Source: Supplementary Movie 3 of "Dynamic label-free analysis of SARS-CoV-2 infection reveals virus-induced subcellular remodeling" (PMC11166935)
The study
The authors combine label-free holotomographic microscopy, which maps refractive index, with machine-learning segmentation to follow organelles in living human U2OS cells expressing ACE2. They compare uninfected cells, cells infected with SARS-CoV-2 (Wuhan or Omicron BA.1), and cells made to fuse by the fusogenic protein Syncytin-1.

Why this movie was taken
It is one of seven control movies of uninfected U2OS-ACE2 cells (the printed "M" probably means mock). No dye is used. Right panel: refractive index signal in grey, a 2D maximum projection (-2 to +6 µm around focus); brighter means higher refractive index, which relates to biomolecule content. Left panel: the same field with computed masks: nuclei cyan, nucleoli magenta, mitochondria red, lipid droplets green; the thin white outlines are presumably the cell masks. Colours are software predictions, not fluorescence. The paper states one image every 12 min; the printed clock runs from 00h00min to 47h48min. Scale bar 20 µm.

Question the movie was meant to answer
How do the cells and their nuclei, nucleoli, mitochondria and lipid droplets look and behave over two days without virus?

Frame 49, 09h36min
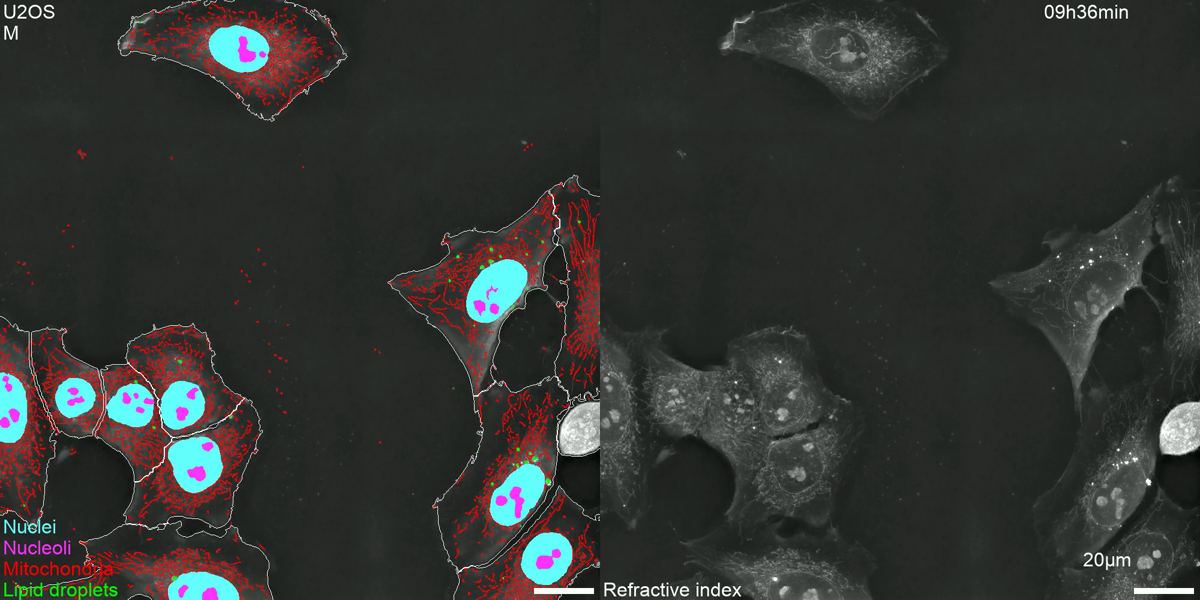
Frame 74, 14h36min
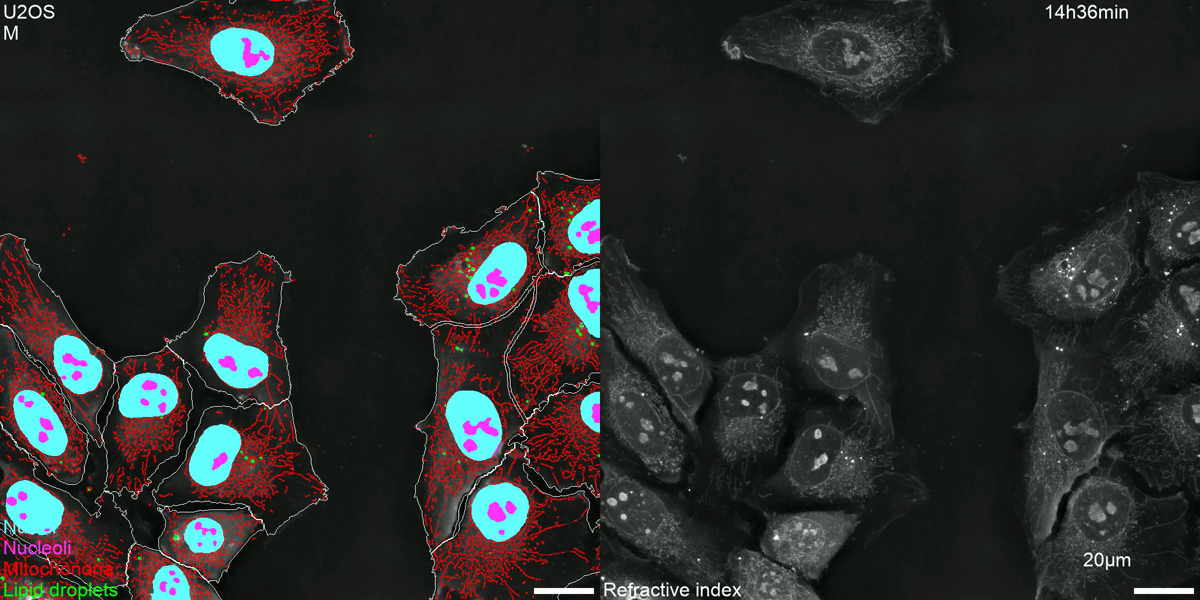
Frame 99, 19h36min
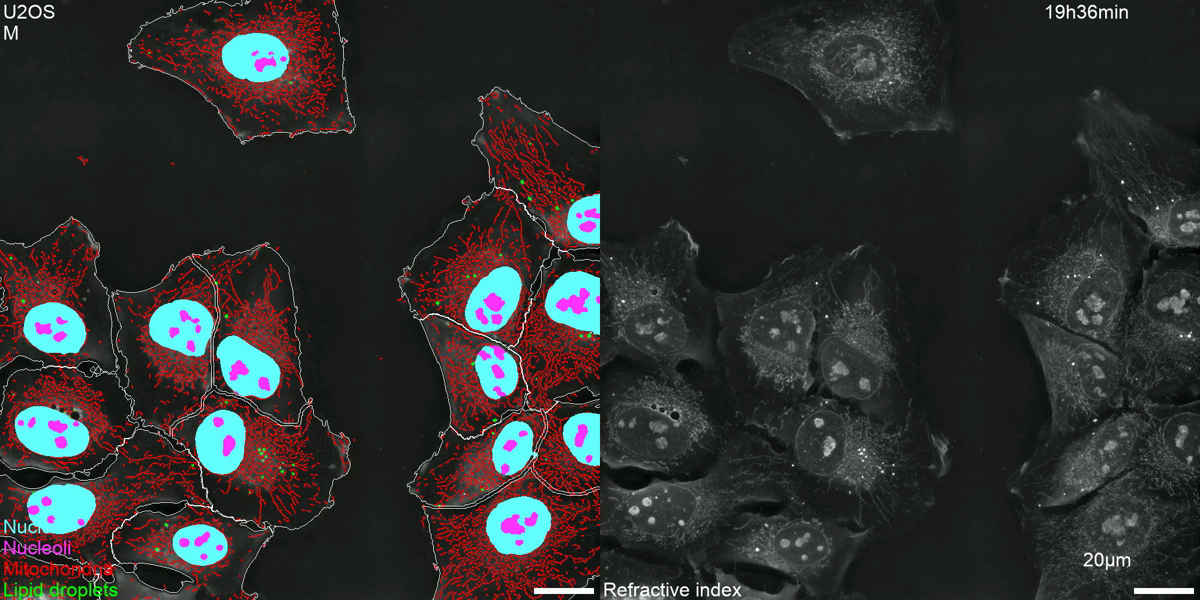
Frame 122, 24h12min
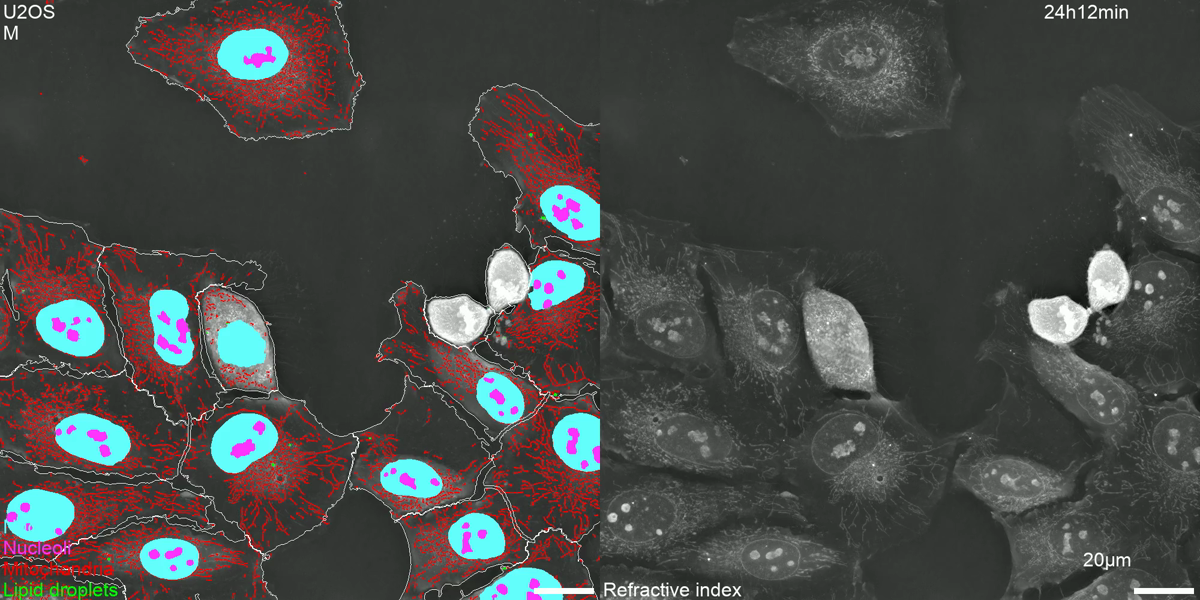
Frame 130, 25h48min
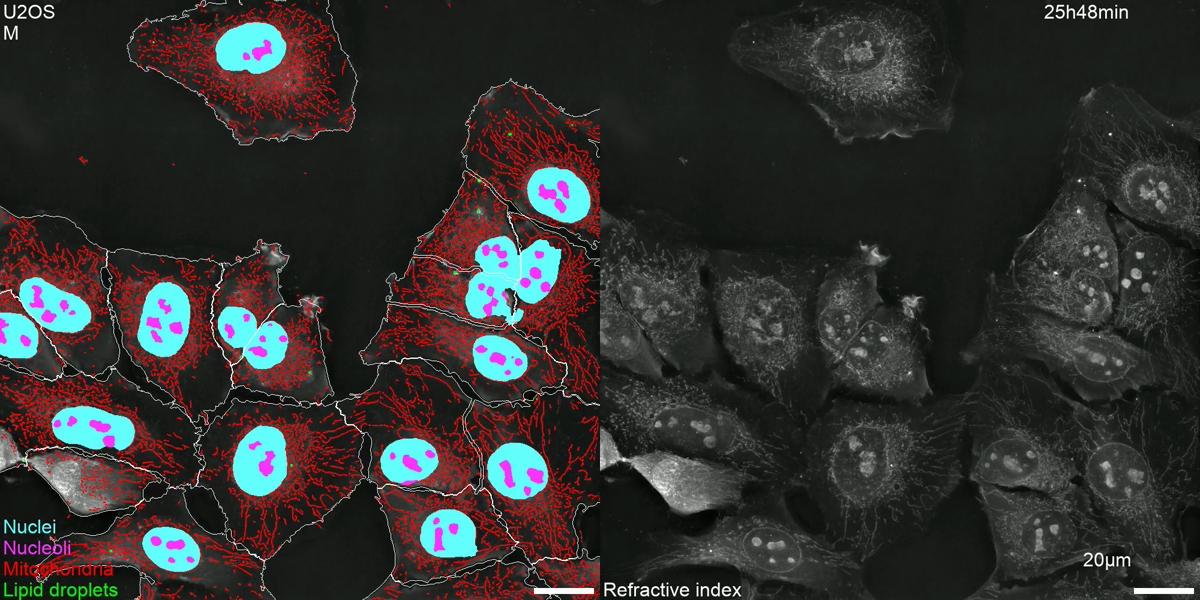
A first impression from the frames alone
A second very slow-cycling cell sits inside the crowded colony, so slow cycling is not explained by isolation. Seen: this cell can be followed through the contact sheets from 09h36, when it lies at the field border, to 39h48 without dividing. It divides around 40h24-40h36. Its interphase therefore lasts at least about 30 h, while four nearby cells born at 07h36-09h36 divide again by about 27h. Its nucleus is among the longest in the close-up (about 25-28 µm) and holds a chain of nucleoli. Inference: the isolated cell's wait of about 36 h is not unique and need not come from lack of neighbours. A slow subpopulation with large nuclei (long G2, higher ploidy or inherited replication damage) could exist in both settings. This weakens the isolation explanation in the summary.

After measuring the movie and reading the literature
One slow-dividing cell among fast-dividing neighbours
In an uninfected human cell culture, one of sixteen timed cells that had neighbours waited at least 31 hours, and very probably about 37 hours or more, before dividing, while the other fifteen took about 17 to 23 hours; so a long wait does not require being alone, although such slow cells are already well known.

No phase, DNA or damage marker exists in this label-free movie, and no second movie repeated the case, so the cause of slow cycling is untested. What can be tested is whether the slow cell is real.

It is. One of sixteen timed cells with neighbours stayed undivided at least 31.2 h; the other fifteen took 17.0-23.4 h, median 18.8 h. Two trackers run in opposite directions follow the nucleus through all 157 frames from 47 to 203, never moving more than 3.7 um per frame and always far from other nuclei. Chromosomes condense at frame 202, align at 203, and two daughters stand at 204, 40h36.

The wait is probably longer. A nucleus at the left border in frames 15-40 carries the same constellation of nucleoli as the candidate after frame 48, and is out of view for only six frames. If it is one cell, interphase lasted at least 37.6 h, similar to the isolated cell (at least 36.2 h).

Four cells born beside it at about 7h48 and 9h12 divided again after about 17-19 h. A 48 h window favours short cycles, and several late cells were still undivided at about 20 h. Isolation is therefore not required for slowness. It may still matter elsewhere: the slowest of the fifteen faster cells had the fewest counted neighbours, though it lies near the border. Early on, the candidate's own group was small; 'crowded' applies mainly later.

The wider claim of a slow subpopulation with large nuclei is not established. Both cells slower than 31 h had the largest nuclei before division, but by only 6-11% over the largest faster cell. The 23.4 h cell and a 25.6 h cell in Movie 4 had small nuclei, and the isolated nucleus simply kept growing. The candidate's two daughters were of normal size, which speaks against doubled DNA. The flat nuclear area over the last hours would fit a long late phase without showing one.

None of three sufficiently long controls gave a verified wait of 30 h; two were too short and one was unopened. Tracks there break, so this absence is weak. The 25.6 h cell in Movie 4 died rather than divided.

In the text passages, Figs 3 and 4 and the supplements examined, division timing is not reported; Fig. 3 appears to show this field as a late still. Long-tailed cycle times in unperturbed cells, lineage rather than proximity effects and U2OS phase variability are published. What remains new is one well-tracked example of known heterogeneity.

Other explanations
1) Missed division or swap: excluded for frames 47-203, about 1%; for the frame 41-46 gap unlikely given the nucleolar pattern, about 5%.
2) Higher ploidy, about 7%: for, area above all 15 faster cells; against, excess only 11% over the largest, and 2 of 2 daughters normal in size. Projected area is a weak DNA proxy.
3) Long G2 or inherited damage: untested. The flat area in the last 7-9 h fits a long late phase, but area may saturate for other reasons. A possible subtype of the best explanation.
4) 'Slow cells have large nuclei': true for 2 of 2 cells >=31 h, but not for the 23.4 h cell (257 um2) or Movie 4's 25.6 h cell (about 160-225 um2). The isolated nucleus grew from 195 to 343 um2 over 36 h, so size may follow time; about 60% as the reading of size.
5) Local stress from the dark round body or light: the body appears about frame 165-168, after >=24 h of waiting; fast neighbours got the same light; about 5%.
6) Density: contact inhibition is unlikely (cells with as many or more neighbours divide on time), about 5%; slowing by sparse surroundings is unlikely for this cell (it had neighbours) but open for the isolated cell.

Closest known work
Nearest: PMC6433297 (passages opened): unperturbed MCF10A intermitotic times peak at 13 h with a long right tail; slow cells (20-35 h) linked to stress/p21 quiescence, not to imaging. Same: spontaneous slow cells in an ordinary culture. Differs: line, reporters, thousands of cells, mechanism. What is left as new: one label-free U2OS-ACE2 example with neighbours timed around it.
PMC6423720 (passages opened): U2OS, PCNA reporter, n=130; G1 and G2 vary strongly between cells; few p21/p27-positive. Same line; no comparable single case in the passages read.
PMC6299096 (passages opened): colon cancer cells, mean 16.1 h, sister correlation 0.73, not explained by proximity.
PMC5364389 (abstract only): replication damage in the mother raises p21 and can arrest daughters in G1; possible mechanism, untested here.
PMC7018508, PMC6478688 (abstracts only): inherited cycle speed and outlier siblings.

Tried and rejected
Missed division or swap in frames 47-203 (rejected). Apparent 42.4 h and 25.4 h tracks in Movie 4: jumps or merges with other nuclei, not counted. Movie 4's 25.6 h cell ended in apparent death, not division. Doubled DNA content: no support from daughters. A z-score against faster cells was discarded because that set excludes slow and censored cells. In a check one '279' and one '208' value printed under 'iso dau' belong to other cells sharing the same frame span, told apart by position. Searches found no U2OS paper on this specific case.

